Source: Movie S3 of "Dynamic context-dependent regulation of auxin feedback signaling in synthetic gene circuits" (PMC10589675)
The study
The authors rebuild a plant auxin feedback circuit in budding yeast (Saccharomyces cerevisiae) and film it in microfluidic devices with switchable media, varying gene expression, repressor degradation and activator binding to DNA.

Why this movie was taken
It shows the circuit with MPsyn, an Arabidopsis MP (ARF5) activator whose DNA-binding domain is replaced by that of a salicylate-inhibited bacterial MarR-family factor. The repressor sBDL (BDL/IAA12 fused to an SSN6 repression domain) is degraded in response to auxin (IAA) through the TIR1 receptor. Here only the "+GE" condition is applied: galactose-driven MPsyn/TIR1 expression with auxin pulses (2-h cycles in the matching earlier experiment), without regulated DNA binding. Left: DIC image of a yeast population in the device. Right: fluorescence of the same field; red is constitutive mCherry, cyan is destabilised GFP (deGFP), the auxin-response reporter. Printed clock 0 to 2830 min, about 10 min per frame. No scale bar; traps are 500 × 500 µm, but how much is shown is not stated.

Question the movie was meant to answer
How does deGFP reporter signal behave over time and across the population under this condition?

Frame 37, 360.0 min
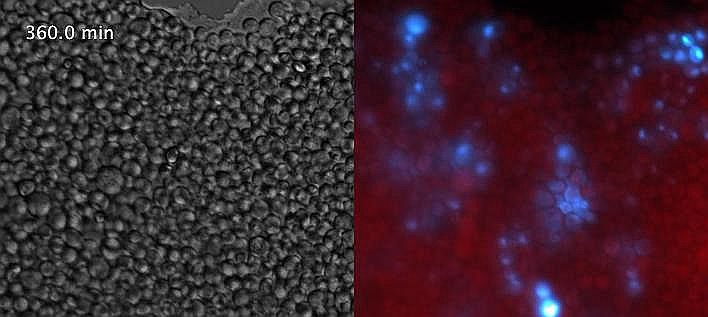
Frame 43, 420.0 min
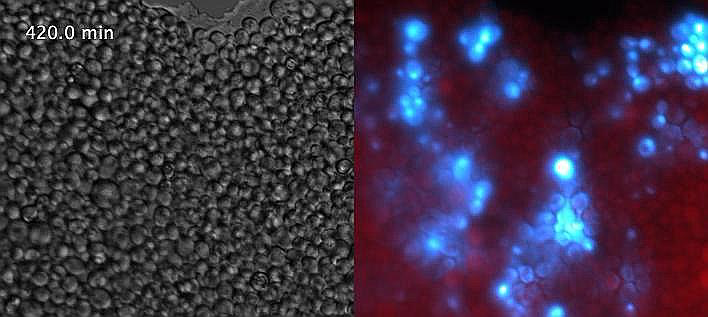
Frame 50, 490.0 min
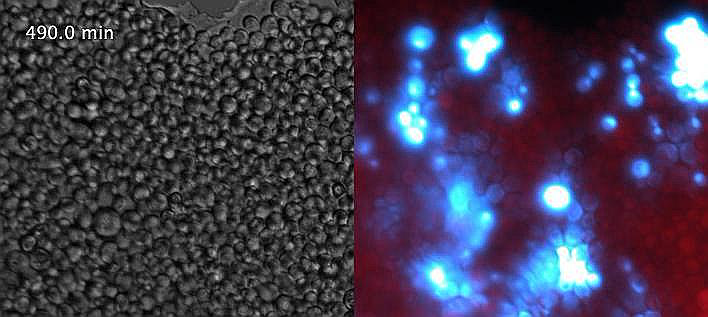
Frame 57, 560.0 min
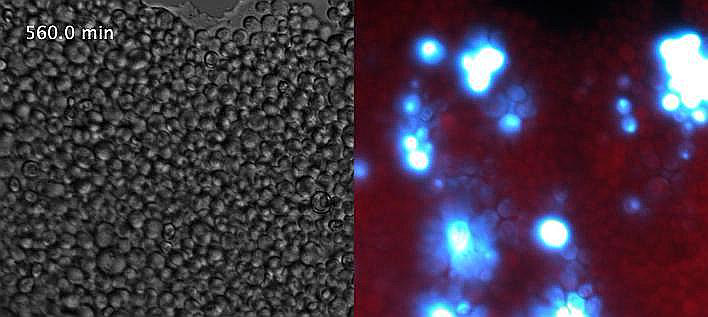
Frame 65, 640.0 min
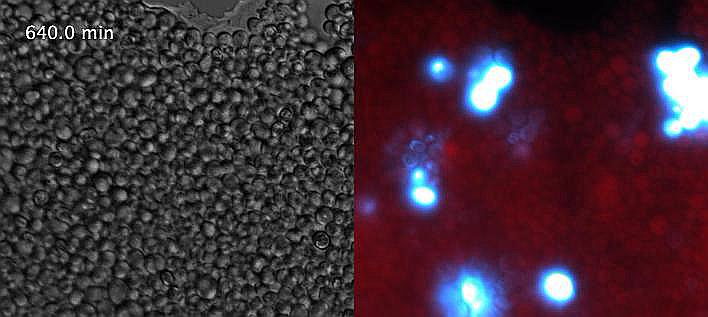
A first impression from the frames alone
Waves follow a progressively slowing rhythm, not a fixed period. Seen: the crests recorded in the notes (about 170, 480, 840, 1250, 1660, 2120 and 2620 min) are about 310, 360, 410, 410, 460 and 500 min apart, and the onsets lengthen in the same way. This near-steady lengthening differs from jitter around one period and from simple following of a 2-h cycle. Established: a linear circuit driven by a fixed period keeps that period. Inference: either the applied input was itself stretched, or a slow state variable such as growth, nutrient status or sBDL/MPsyn/TIR1 recovery drifts over two days and sets the recurrence time. A beat between two fixed-period inputs would give a constant interval, so it does not explain the drift.

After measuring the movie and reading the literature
Yeast reporter waves come progressively further apart
In one filmed trap of yeast carrying a rebuilt plant auxin circuit, glowing reporter waves that the paper sums up as one every six hours come 5 hours apart at first and over 8 hours apart two days later; three of the paper's five averaged graphs show a similar stretch without comment, and its cause, equipment or cells, is untested.

What could not be tested comes first. No valve log, dye trace or constant-medium control is available, so this movie cannot say whether the input or the cells slowed.

The rhythm itself is real at the level of the whole field. In this one trap the reporter rises and falls seven times, and the six crest gaps go 300, 360, 410, 410, 460 and 500 minutes. Following the moving cells and dropping saturated pixels gives 300, 370, 400, 430, 450 and 490. Jitter around one period rarely does this (p = 0.013 or less), though six gaps are few. Other measures are rougher: troughs, onsets and steepest rises lengthen with reversals, and none of nine tiles lengthens monotonically, only two showing all seven crests. Patchy, drifting clones may explain that, but I did not show it.

Repetition is mixed. Among four other movies none repeats it cleanly. Movie S1, the same condition with the original activator, lengthens until a last short gap, and its order depends on how peaks are picked. S2 and S4 are irregular. S5 keeps a 13.3-frame ripple in all three thirds. Among the five microfluidic averages in the paper, three lengthen: Fig. 2E (29 traps; 5.2 to 8.2 hours, or 6.5 to 8.2 without the first crest at the axis edge), Fig. 1G (16) and Fig. 1K (26). Figs 2F and 2G do not. I read these by eye and did not count single traps.

The three lengthening averages crest at nearly the same plotted hours, which suggests a shared timing. The direct test between movies does not establish it: S1 against S3 gives p = 0.075 at a 28-frame lag, S2 against S3 p = 0.58. I put input or medium drift at 45%, since syringe heights under gravity switched the media, and slow cellular change at 40%. S5 speaks against a general equipment fault. Cell flow falls in S3 but rises in S1, so growth is not a clean account either.

The paper reports a 6-hour period and a circuit that 'precisely counted' stimuli. The gaps here run from about 2.3 to 3.8 cycles by S5's ripple, a ruler borrowed from another run. The drawn input bars differ between panels, 1.8 to 2.4 hours, and S3 meets Fig. 2E only if a frame is 11 minutes; both are unresolved.

Verdict: a real trend, already plotted by the authors without comment; a caution about counting, not a new circuit property.

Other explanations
(1) Cell-state drift (growth, GAL memory, MP/TIR1/sBDL build-up), about 40%. For: S3 cell flow falls from 3.15 to 2.43 px/frame, and S5's steady ripple shows the platform can hold time. Against: in S1 flow rises (0.58 to 2.18) while the rhythm mostly lengthens. In S3 an earlier flow estimate rose from 3.17 to 3.77 before falling, so it does not track the stretch. Flow is a poor growth measure.
(2) A fixed count of three 2-h pulses (the paper's view), about 5% as a full account. Crest gaps are 2.3 to 3.8 cycles by S5's 13.3-frame ripple, or 2.5 to 4.2 by the nominal 2 h; the input in S3 itself is unmeasured, and integer slips are not excluded.
(3) Imaging clock error, about 5%. S3 crests meet Fig. 2E only if a frame is 11 min rather than the printed 10; a constant factor would not create lengthening, a varying one could.
(4) Fixed period plus jitter, about 5%: p 0.013 or less.
(5) Outflow, saturation: not sufficient for the field trend, though tiles are ragged.
(6) A beat of two fixed inputs gives a constant interval, so does not fit.

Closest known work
Nearest opened: PMC10589675, the source, which plots the lengthening and reports a 6-h period. What is left as new is only the remark that the gaps lengthen and that this sits badly with a fixed count. PMC8242030 (opened, passages; a check found no match for its terms): same lab, yeast communities synchronised by periodic chemicals without coupling; its 'phase drift' is between communities, not over time. PMC9711524 (opened, passages): same lab, 1-3 h stimuli, periods around the stimulus; no lengthening in the passages read. Abstracts only: PMC9126873, period doubling in a forced cell-free oscillator; PMC5293160, GAL induction depends on nutrient history; PMC5792956, modelled Aux/IAA feedback.

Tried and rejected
Valve trace in the main movie (DIC mean, sharpness, frame correlation, notch background, edge shift, flow): no consistent 2-h line; no positive control, so it counts for nothing. Ripple at 13.3 frames: 0.0073 in S3, 0.0209 in S5; injecting the S5 ripple into S3 gave 0.0185, so one of S5 size is absent but a smaller one is not excluded. Shared timing between movies: S1-S3 r = 0.71 at a lag of 28 frames, p = 0.075, while a constant sine already matches S1 at 0.66; S2-S3 p = 0.58: not established. Regional repeat: 0 of 9 tiles monotone, which went against a trap-wide claim at every place. Searches: 3 on period lengthening (20, 36, 37), and 5 on the circuit, synchrony, GAL and gravity drift (19, 30-33): no direct match in what they returned.

